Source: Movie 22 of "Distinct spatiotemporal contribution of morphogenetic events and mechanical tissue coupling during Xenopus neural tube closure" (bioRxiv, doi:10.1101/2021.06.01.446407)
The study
The authors film living frog embryos at neurula stages, track single cells, and use morpholino knockdown and light-triggered release of ATP to study how the neural plate (the future neural tube) and the neighbouring surface ectoderm behave during closure.

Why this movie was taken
To change contractility in one tissue at a chosen time and place. Embryos expressing membrane-GFP (cell outlines) were given DMNPE-caged ATP (100 µM, added 1 h before imaging) and kept in the dark until stage 14. UV light, 45 s according to the methods, frees the ATP, which earlier work reported induces contraction in Xenopus ectoderm. Here UV was aimed at the neural plate; the caption says the excited region appears as a bright area. Single confocal view: neuroepithelium left, surface ectoderm right, before and after uncaging. Grey shows the fluorescence signal. Frame interval and scale are not stated, and no clock is printed.

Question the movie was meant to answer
How do cells of the neuroepithelium and of the surface ectoderm behave before and after ATP is uncaged within the neural plate?

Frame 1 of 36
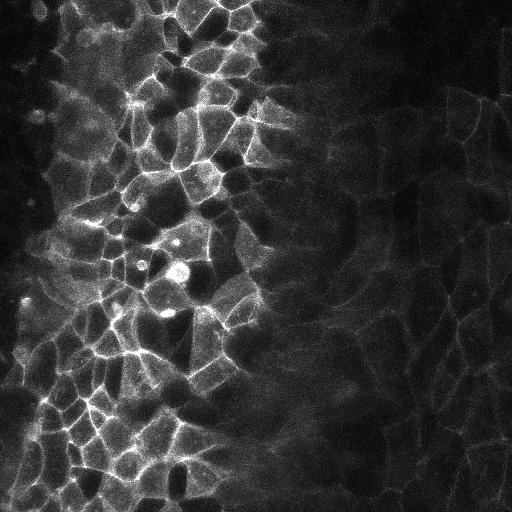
At about stage 14 this frog embryo has an open neural plate, a sheet of neuroepithelium joined at its border to surface ectoderm. During closure, neural cells normally shrink their apical faces: actomyosin beneath the apical membrane contracts, adherens junctions pass the tension to neighbours, and the plate narrows and bends while the surface ectoderm moves in toward the midline. Because the tissues are coupled, force made in one may deform the other. The experiment tests this by freeing ATP over the neural plate alone. Extracellular ATP probably acts through purinergic receptors and calcium to raise actomyosin contractility, though membrane-GFP reports only cell outlines, not myosin or calcium.

No uncaging area is visible, so this is probably the resting state. The neural cells form a continuous mosaic of polygons, with small apices wedged among much larger ones, consistent with cells constricting asynchronously, although one image cannot show whether any is shrinking. The surface ectoderm cells are generally broader, some elongated, and fit together without gaps. Their faint outlines, and the blurred zone at the border, more likely reflect patchy labelling and tissue curving out of focus than missing junctions. A few intensely labelled round bodies in the plate could be shed or dying cells.

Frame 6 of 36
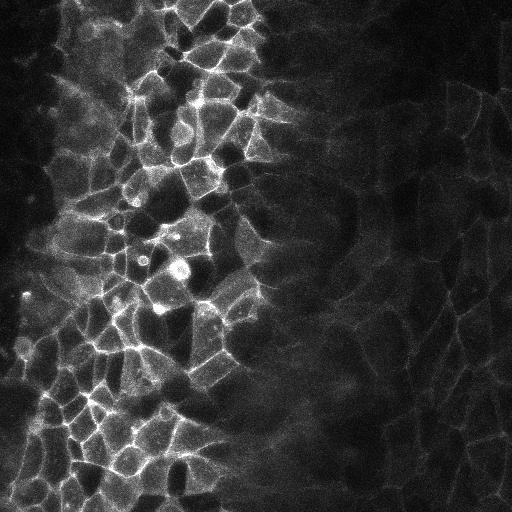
The neural plate still appears to be in its resting, pre-uncaging state: no illuminated region has appeared, and neither tissue contracts strongly as a sheet. Most neural apices keep their size and neighbours, and the surface ectoderm cells keep their broad outlines. The small shift shared by both tissues is mostly drift; any closure beneath it changes the plate's width by less than about 1%. This gives a baseline of little net deformation against which any ATP response can be judged.

Individual neural cells are nevertheless active at their surfaces. One elongated cell gradually develops a rounded, membrane-bounded lobe that bulges toward its unlabelled neighbour, and the cell beside its lower end gathers membrane-GFP along one corner. These could be blebs or folds, formed where cortical contraction pushes out or crumples apical membrane. In other constricting epithelia, such excess membrane is often taken up by endocytosis, but no uptake is resolved here. Early rounding or division of the lobed cell is an alternative, as no chromosomes are marked. The intensely labelled round bodies persist largely unchanged.

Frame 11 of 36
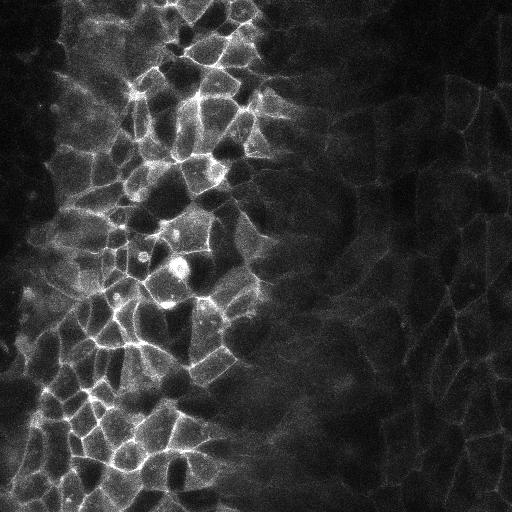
The neural plate is still in its baseline state, and that baseline is not quite static: no illuminated region has appeared, but since the first frame the plate has narrowed by roughly 1.5% and the surface ectoderm has come slightly closer. This steady creep is probably ordinary closure, and any ATP response must exceed it. Neural apices and ectoderm cells broadly keep their sizes and neighbours. Local membrane remodelling continues in single neural cells, so it cannot be a response to uncaged ATP.

The elongated cell keeps its rounded lobe for most of the interval, then loses it within a single frame step, leaving a smooth, undivided outline. Meanwhile the cell below its lower end turns its membrane-rich corner into a distinct rounded pocket, which persists. Asynchronous growth and loss fits blebs or apical folds: cortical pressure probably pushes membrane out, and a rebuilt actomyosin cortex could then pull it back. Shedding, internalisation or a slight focus change could also remove the lobe from this single plane. With no furrow or paired daughters visible, division of the lobed cell now looks less likely. The intensely labelled bodies lower in the plate remain, consistent with longer-lived debris or dying cells.

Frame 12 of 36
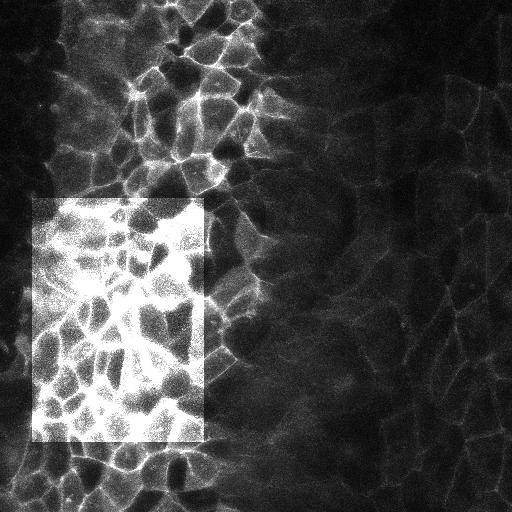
The movie now marks where UV light will free, or is freeing, ATP: a block of neural plate, with the surface ectoderm left outside. The block's straight edges cut across single cells, so its brightness marks the target rather than a burst of membrane-GFP, and the apparently thickened borders are saturation, not membrane gathering at junctions.

This view cannot show whether the tissue has started to respond, because it is the last pre-uncaging image with the chosen region brightened: every neural and ectodermal cell is exactly where it was. The unchanged shapes are therefore not evidence of a delay. A short delay is nevertheless expected, because cleaving the cage is fast, whereas receptor signalling, calcium and myosin activation must follow. In Xenopus epithelia exposed to cell lysate, whose main contractile signals are ATP and UTP acting through P2Y2 receptors, contraction starts after 10–20 s and lasts about 2 min (PMC12516192).

Freed ATP probably also diffuses past the block until ectonucleotidases degrade it, so neighbouring neural cells are not perfect unstimulated controls. Both neural plate epithelium and epidermis can respond in that earlier work, so later ectoderm movement could reflect mechanical pull or spreading ATP; its timing and direction may help separate them.

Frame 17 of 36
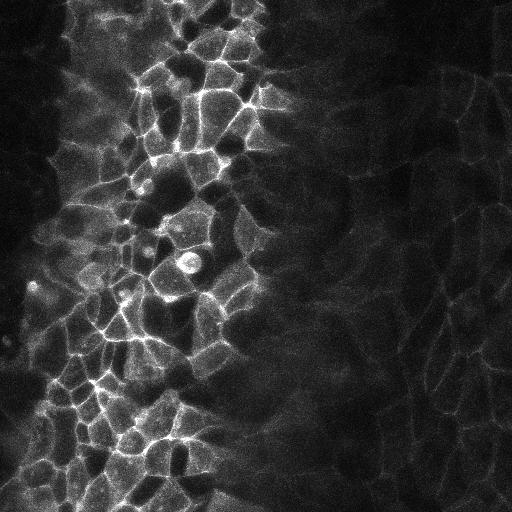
The neural plate has contracted across the uncaging pause: level with the stimulated region it is about 4% narrower than before UV, several times the slow narrowing seen over the whole baseline. Its border and far side have come closer together, and cells past its lower end have advanced further than those beyond its upper end. Drift alone cannot make such convergence. The same still is held until this first post-UV view, so the response happened unseen over an unknown time. Apices in the block are typically about 9% smaller, unevenly so, and neighbours stay joined, fitting a calcium-driven rise in actomyosin tension carried through intact junctions. Shrinkage is strongest in the lower block and toward the border, and weaker in the plate above it. The surface ectoderm has moved toward the plate, consistent with being pulled; the poorly focused ectoderm next to the border is also about 3% narrower, so weak contraction by spreading ATP is not excluded.

Rounded, membrane-rich bodies now dot the neural apices, and some cell edges look ragged. These are probably blebs or crumpled apical membrane, though extruding cells could look similar. At least two lie outside the patch where none was evident before, so ATP may have spread, or baseline blebbing continues. The earlier corner pocket has meanwhile shrunk, showing such structures can be transient.

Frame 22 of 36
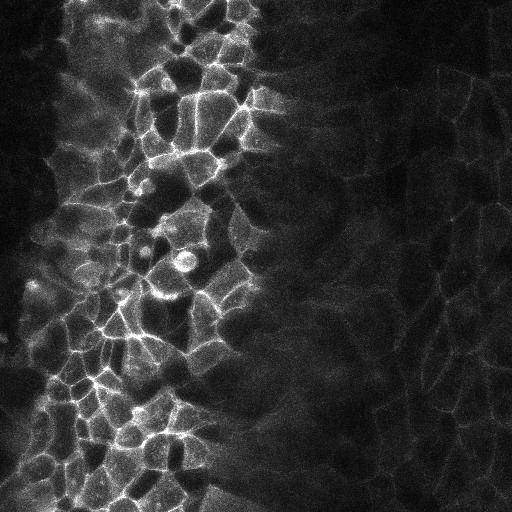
The plate's contractile response continues, now narrowing about three times as fast per frame as before uncaging. Neural cells beyond the lower end of the stimulated region keep moving up toward it and those beyond the upper end move slightly down, so the sheet shortens along its length as well as across it. The narrowing is lopsided: within the block, the half next to the surface ectoderm narrows by about 3% and the far half by about 1%. The far side's small outward shift accompanies a sideways jump of both tissues, so it is not evidence that this side relaxes. Typical apices in the block lose about another 7% of their area while keeping their neighbours, which fits tension shared across the sheet rather than collapse of single cells.

Local membrane remodelling is also clear. The cell beneath the intensely labelled round body spreads a small corner accumulation into a broad crescent along its lower edge, a rounded lobe sharpens in a cell higher in the plate, and a knob grows lower down. These are probably blebs or folds in membrane left over as the cortex contracts.

The surface ectoderm follows toward the plate, and cells nearer the border move further than those behind them, so the sheet away from the border stretches about 2% toward the plate. Stretch rather than shrinkage favours passive pull.

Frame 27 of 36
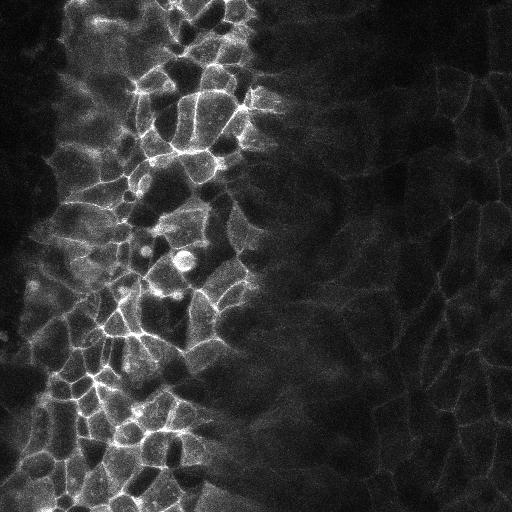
The contractile response is slowing: the stimulated region loses about half as much area as in the previous interval. Neural cells at the plate's border still creep toward the plate's centre, most clearly level with the block and below it, while the upper plate changes less. Apices in the block shrink only a little further and keep their neighbours. The freed ATP has probably been diluted or degraded and its calcium signal has faded, leaving residual tension, or the tissue's stiffness now balances the pull; ordinary closure could also account for some of this slow movement.

The excess membrane is being reorganised. Below the intensely labelled round body, the cell's crescent stays continuous at first, then breaks into separate rounded beads along the same edge. The lobe higher in the plate shrinks. This fits blebs or folds retracting or pinching into vesicles, although neither uptake nor shedding is resolved. The round body itself persists.

The surface ectoderm still moves slightly toward the plate, more near the border than farther away, so the sheet away from the border stretches by roughly another 1.5%. It lengthens toward the contracting plate instead of shrinking, so no delayed contraction from spreading ATP is evident there.

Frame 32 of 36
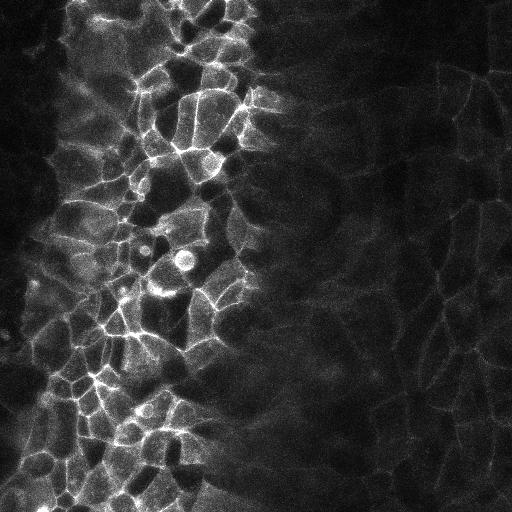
The neural plate's contraction has subsided to about its pre-uncaging pace, while single neural cells keep remodelling their apical membrane. The stimulated region loses only about 1% more area, junctions keep their neighbours and the narrowing already gained is held, so tension and tissue resistance are probably close to balance.

The neural cell just below the large paired cells changes most. Membrane-GFP gathers at its outer corner, then within a few frames rounds up into a distinct lobe, while a ragged labelled patch beside that corner disappears. This is the same cell and corner that formed a rounded pocket before uncaging and then lost it, so the site seems to bleb or fold repeatedly, and this lobe need not be a response to ATP. It may draw in the ragged patch; a constricting neighbour pressed against the corner is an alternative. Lower in the plate, another cell forms a small ring-like pocket.

Below the intensely labelled round body, the beads rejoin into a thicker continuous crescent, which weakens my earlier suggestion that they were pinching into vesicles and favours connected folds.

The surface ectoderm shows no clear contraction and almost no further movement toward the plate.

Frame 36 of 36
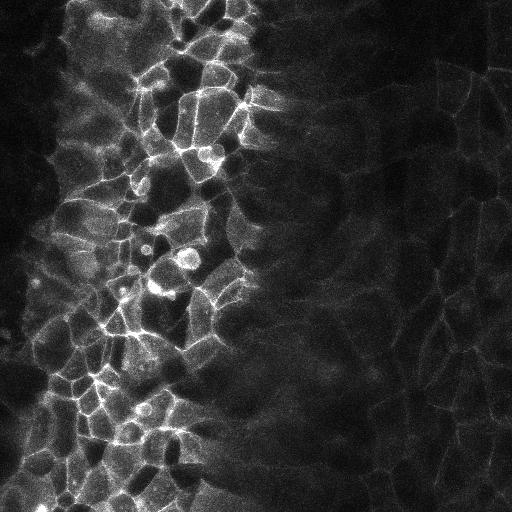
The neural plate holds its shape as a sheet while single cells keep pushing out apical membrane, so local surface activity outlasts the tissue-scale pull. Junctions around the stimulated region and the plate border barely move, and the narrowing does not recoil.

In the cell below the large paired cells, a second lobe emerges beside the first, grows past the cell's outline over its unlabelled neighbour, and the cluster then separates into several rounded lobes. Crossing a junction without displacing it favours apical blebs over the constricting-neighbour alternative I raised. Cortical pressure probably drives them, though shedding or extrusion could follow.

The intensely labelled round body swells slightly and becomes irregular, so inert debris now seems less likely than a blebbing or dying cell. The crescent below it condenses into one corner, leaving a beaded tail.

The surface ectoderm still shows no clear contraction. Over the movie, ATP release is followed by about 9% narrowing of the plate level with the block, against roughly 1.5% during the baseline and under 4% above the block, with the ectoderm drawn along and slightly stretched. The quickening after UV supports an ATP effect, but without a UV-only control ordinary closure may contribute.

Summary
The neural plate narrows because its cells generate apical actomyosin tension, and adherens junctions carry that tension to the surface ectoderm. The movie tests this coupling by freeing ATP, which probably acts through purinergic receptors and calcium, over the plate alone.

In frames 1–11 the plate narrowed by only about 1.5%, probably ordinary closure, while single cells formed and lost membrane lobes. Frames 12–16 repeat frame 11 with the UV block brightened, so the onset is hidden. By frame 17 the plate level with the block was about 4% narrower. Narrowing then ran at about three times its earlier pace per frame (frames 17–22), slowed (frame 27), and returned to roughly the baseline pace and then stopped (frames 32–36), without recoil. The final narrowing was about 9% level with the block and under 4% above it, strongest toward the border. Apices in the block ended typically about a fifth smaller, unevenly, so the strain was shared among many cells. The surface ectoderm moved toward the plate, and away from the border it stretched about 5% in that direction after frame 17. Membrane lobes outlasted the tissue-scale movement, so cortical activity probably continued after tension and resistance had nearly balanced.

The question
Partly answered. Before uncaging, both tissues were nearly static apart from slow closure (frames 1–11). Afterwards the neuroepithelium contracted, most in the lower part of the stimulated region (frames 17–27), then slowed. The surface ectoderm shifted toward the plate and stretched rather than shrank, as expected if neural tension pulls it through intact junctions. The faster pace and its concentration in the block support an ATP effect. However, the response delay is not recorded, spreading ATP is not excluded (ectoderm next to the border narrowed slightly across the UV pause), no control (UV without caged ATP) is shown, and the border is out of focus. Tissue tilting out of the single plane could mimic small strains, and no frame interval means no absolute rates.

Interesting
1. Neural cells form rounded apical lobes before and after uncaging; one cell does so twice at the same corner (frames 8–11 and 30–36), the second time spreading over a neighbour. These could be blebs driven by cortical pressure at a weak site. I am fairly sure of the lobes, but not that ATP increases them. Image membrane, F-actin and myosin in three dimensions, and count lobes with and without caged ATP.

2. The contraction is lopsided and does not relax. The border half of the block narrows more than the far half from the first post-UV view. In earlier work, Xenopus epithelium relaxed after each pulse of lysate, whose main contractile signals are ATP and UTP (PMC12516192). The halves could differ in stiffness, and ordinary closure could lock in the strain. Confidence is moderate for the pattern, low for the cause. Uncage symmetric regions, follow longer, and compare recoil after laser cuts on each side.

3. One intensely labelled round body persists throughout and becomes irregular by frame 36, while the membrane crescent in the cell below it thickens and condenses. It may be a dying or extruding cell, with the neighbour's membrane responding to it. Confidence is low, since the two may be unrelated. Add a caspase reporter and nuclear label, and check depth with z-stacks.

